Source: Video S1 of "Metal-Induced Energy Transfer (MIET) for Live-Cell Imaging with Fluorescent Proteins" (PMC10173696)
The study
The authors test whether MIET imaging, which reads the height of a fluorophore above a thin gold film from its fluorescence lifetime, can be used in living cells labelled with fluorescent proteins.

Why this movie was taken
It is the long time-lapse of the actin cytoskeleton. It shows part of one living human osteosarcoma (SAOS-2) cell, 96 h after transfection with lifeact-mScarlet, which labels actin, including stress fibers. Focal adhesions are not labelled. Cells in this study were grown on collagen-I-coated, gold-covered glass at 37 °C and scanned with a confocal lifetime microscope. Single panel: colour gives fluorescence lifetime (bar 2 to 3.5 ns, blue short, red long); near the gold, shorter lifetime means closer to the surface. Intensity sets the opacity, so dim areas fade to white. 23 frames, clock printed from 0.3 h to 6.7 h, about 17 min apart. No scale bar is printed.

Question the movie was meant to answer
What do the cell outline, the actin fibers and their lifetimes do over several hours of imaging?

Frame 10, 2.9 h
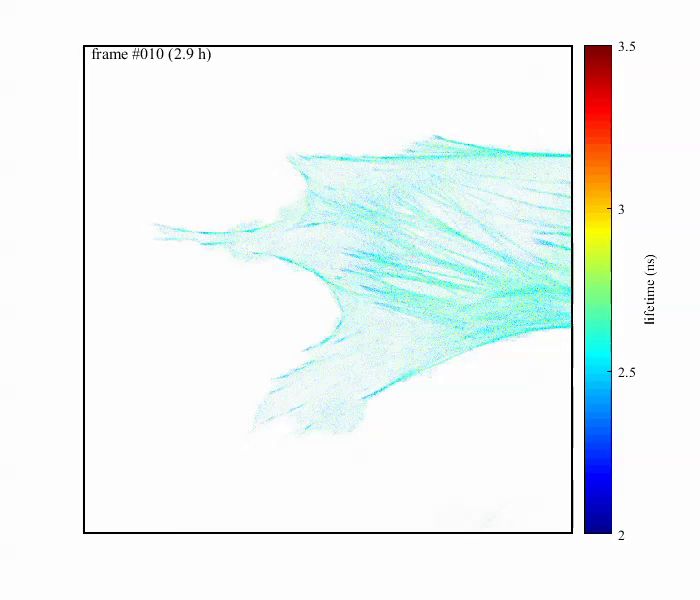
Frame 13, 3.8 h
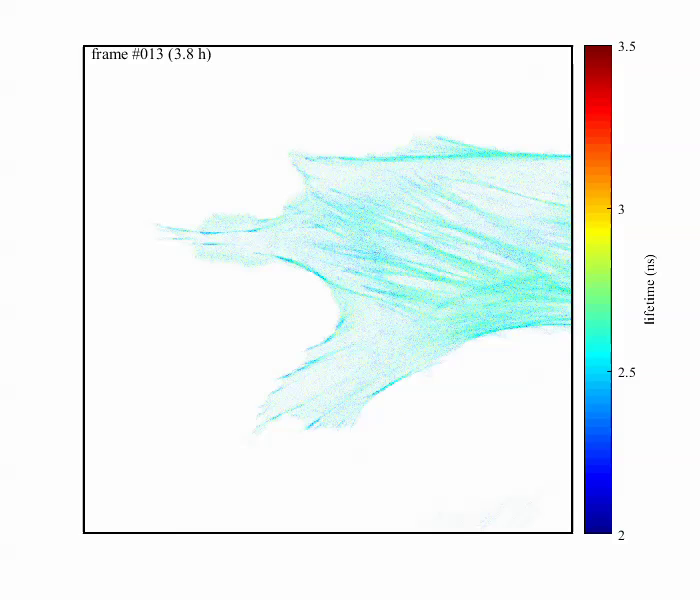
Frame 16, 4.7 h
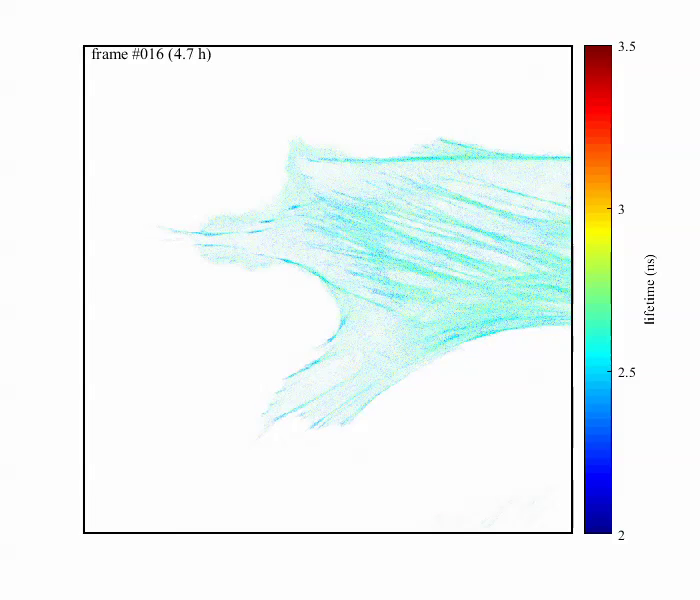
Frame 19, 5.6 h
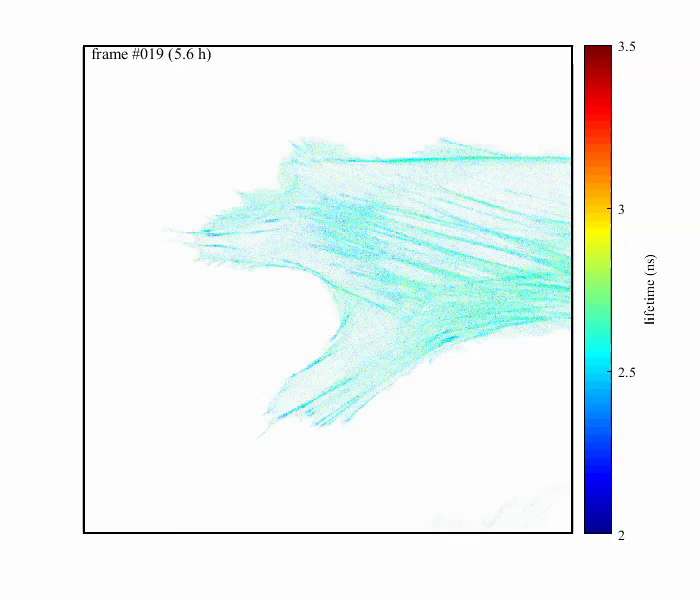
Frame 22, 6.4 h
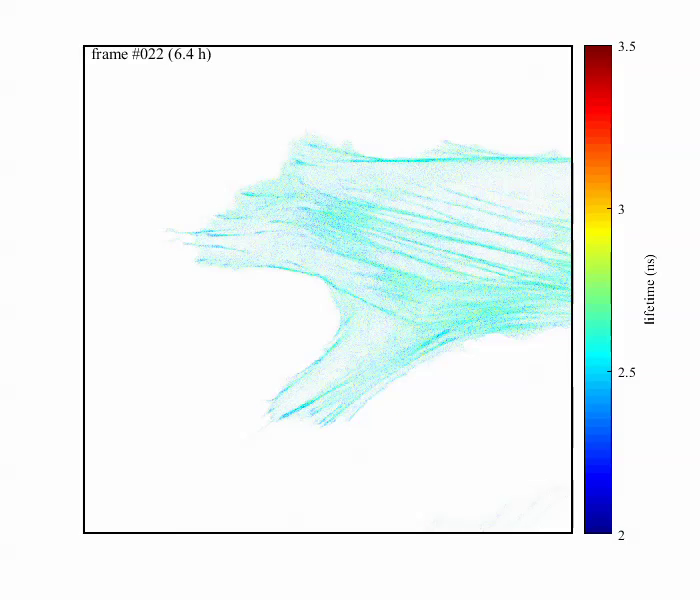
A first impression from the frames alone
The two extensions exchange form: the thin process becomes a broad sheet while the broad second lobe becomes a narrow, fiber-filled arm. Seen: at the start the process is a two-strand spike and the second lobe is a broad, thinly labelled lamella. From about 2.6 h sheet spreads along the process. From about 3.8 h the lobe loses its rounded outer part and fills with converging bundles. By 6.4 h the process is palmate and the lobe is narrow and fibrous. The notes measured only about a 4% dip in visible area, largely recovered. Established: protrusive and contractile programs can be mutually inhibitory, and edges can compete for actin, Rac/Rho activity or membrane. Inference: the cell may be reassigning a front-like and a tail-like role between two existing arms without moving its body. Independent local events could give the same result.

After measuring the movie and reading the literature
A thin arm spreads; a lobe loses its rim
In the one bone-cancer cell filmed, a thin spike widened into a sheet while a neighbouring lobe first grew, then lost its soft outer rim and gained actin bundles; the two arms did not trade forms, and one event cannot show whether they are linked.

This is one event in one SAOS-2 cell. The tests that would show coupling, namely perturbing one arm, biosensors and more whole cells, cannot be run, and those that could be run do not establish it.

Seen: a thin process and a broad lobe, adjacent arms, both change form. From frames 9-10 a thin sheet appears on both flanks of the two-strand process. Corrected for a common rightward shift of about 3 µm, the process grows from 193 to 526 µm². The lobe loses its rounded rim around frames 13-14 and fills with bundles.

"Exchange form" overstates this. The lobe first grew from 519 to 623 µm² and then returned to 515; at 6 of 6 thresholds it peaked at frame 10 and ended within about 5% of its start. Bundle area rose in both arms, 36 to 69 µm² in the process and 51 to 80 µm² in the lobe; the process merely diluted its bundles with sheet, and its outer part largely regained its bundle fraction. Lobe ribs were already visible before the rim was lost.

Is one arm's gain the other's loss? The process turned upward near frame 6 and the lobe downward near frame 9. Thereafter they run oppositely (r -0.95), but before that they rose together (+0.72). Across six thresholds the overall correlation ranged from +0.18 to -0.78, with shuffle p 0.12-0.54. Against my reading, low thresholds leave a negative relation after detrending (down to -0.68) and between steps (down to -0.41); it weakens at higher ones. So coupling is neither shown nor excluded.

Other parts of the outline also took part. The upper-left corner spread again from about frame 16, and the lower and upper borders lost about 246 and 150 µm², starting in the first frames. I therefore favour local remodelling at several edge sites of this cell, at about 60%, with competition between the arms at about 20%. Lamellipodium, adhesion and contractility are inferred, because only actin is labelled. A reassigned front and tail is not demonstrated: the lobe is no smaller than at the start.

The source paper describes the movie only as part of a migrating cell imaged for hours; figures 4 and 5 show other cells, and the two other movies opened are Dictyostelium. The nearest work opened describes melanoma cells with two lamellipodia oscillating out of phase. What is left as new is one uncontrolled example, so interest is low.

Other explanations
1. Competition or mutual inhibition between the two arms, about 20%. For: near-coincident turning points; opposite trends after f9; residual negative relation at low thresholds. Against: areas rise together before f9 (+0.61 to +0.82); shuffle p 0.12-0.54; lobe loss from peak (108 µm²) is about a third of process gain. Deciding test, local Rac activation or blocking in many whole cells, cannot be run here.

2. Whole-cell redistribution: borders pull in while the left front spreads, about 17%, and compatible with the best explanation. For: corrected visible area stays within 3973-4162 µm²; process against upper border r -0.92. Against: monotonic trends, shuffle p 0.07-0.22; the cell runs out of the field.

3. Artefact of shift, brightness or threshold as the whole story, about 3%. The 3 µm shift inflated the lobe's narrowing, brightness changes between frames and the correlation depends on threshold. But outline changes and bundles are visible and the area courses hold at 6 of 6 thresholds after correction.

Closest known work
Nearest, PMC5436877 (opened passages): describes melanoma cells whose two lamellipodia oscillate out of phase, and models competition for Rac and Rho. Same: two protrusive sites, opposite trends (here only after f9). Differs: opposite ends, repeated oscillation, PI3K readout. Left as new: only one uncontrolled example in a SAOS-2 cell with adjacent arms and a fiber readout.

PMC13279283 (opened passages): local Rac activation raises Rho at the opposite side of HL-60 cells; cites competition between fronts. Differs: experimental activation, cell type.

PMC4167701 (opened passages): lamellipodia advance over filopodia whose shaft adhesions mature and join stress fibers. Same: sheet along existing spikes. Differs: seconds to minutes, early spreading, adhesion marker.

PMC3914813 (opened passages): lamellipodia repeatedly form and retract.

PMC4766498 and PMC10724141 (search openings only): Rho GTPases in protrusion-retraction. PMC3317800, PMC4625555 and PMC4628555 could not be opened.

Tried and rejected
Fixed-region areas: rejected after the common 3 µm shift was found, which made the lobe seem to end below its start (a check against). Uncorrected overall r of -0.79 as evidence of coupling: shuffled increments give p 0.13-0.16, and it vanishes at the high threshold. My first reading that the arms converge in fiber fraction: narrowed, since the distal process mostly regains its fraction and absolute bundle area rises in both arms. My first statement that step-to-step changes are uncorrelated: narrowed, since step r reaches -0.41 at the lowest threshold. Lag search: weak negatives at many lags, no clear lead. Lifetime from display colour: process 2.579 to 2.585 ns, lobe 2.564 to 2.582 ns; no opposite change, and too coarse for height. Dim neighbouring cell as a drift marker: unreliable, 6 px jump, so stage drift and cell movement cannot be separated.

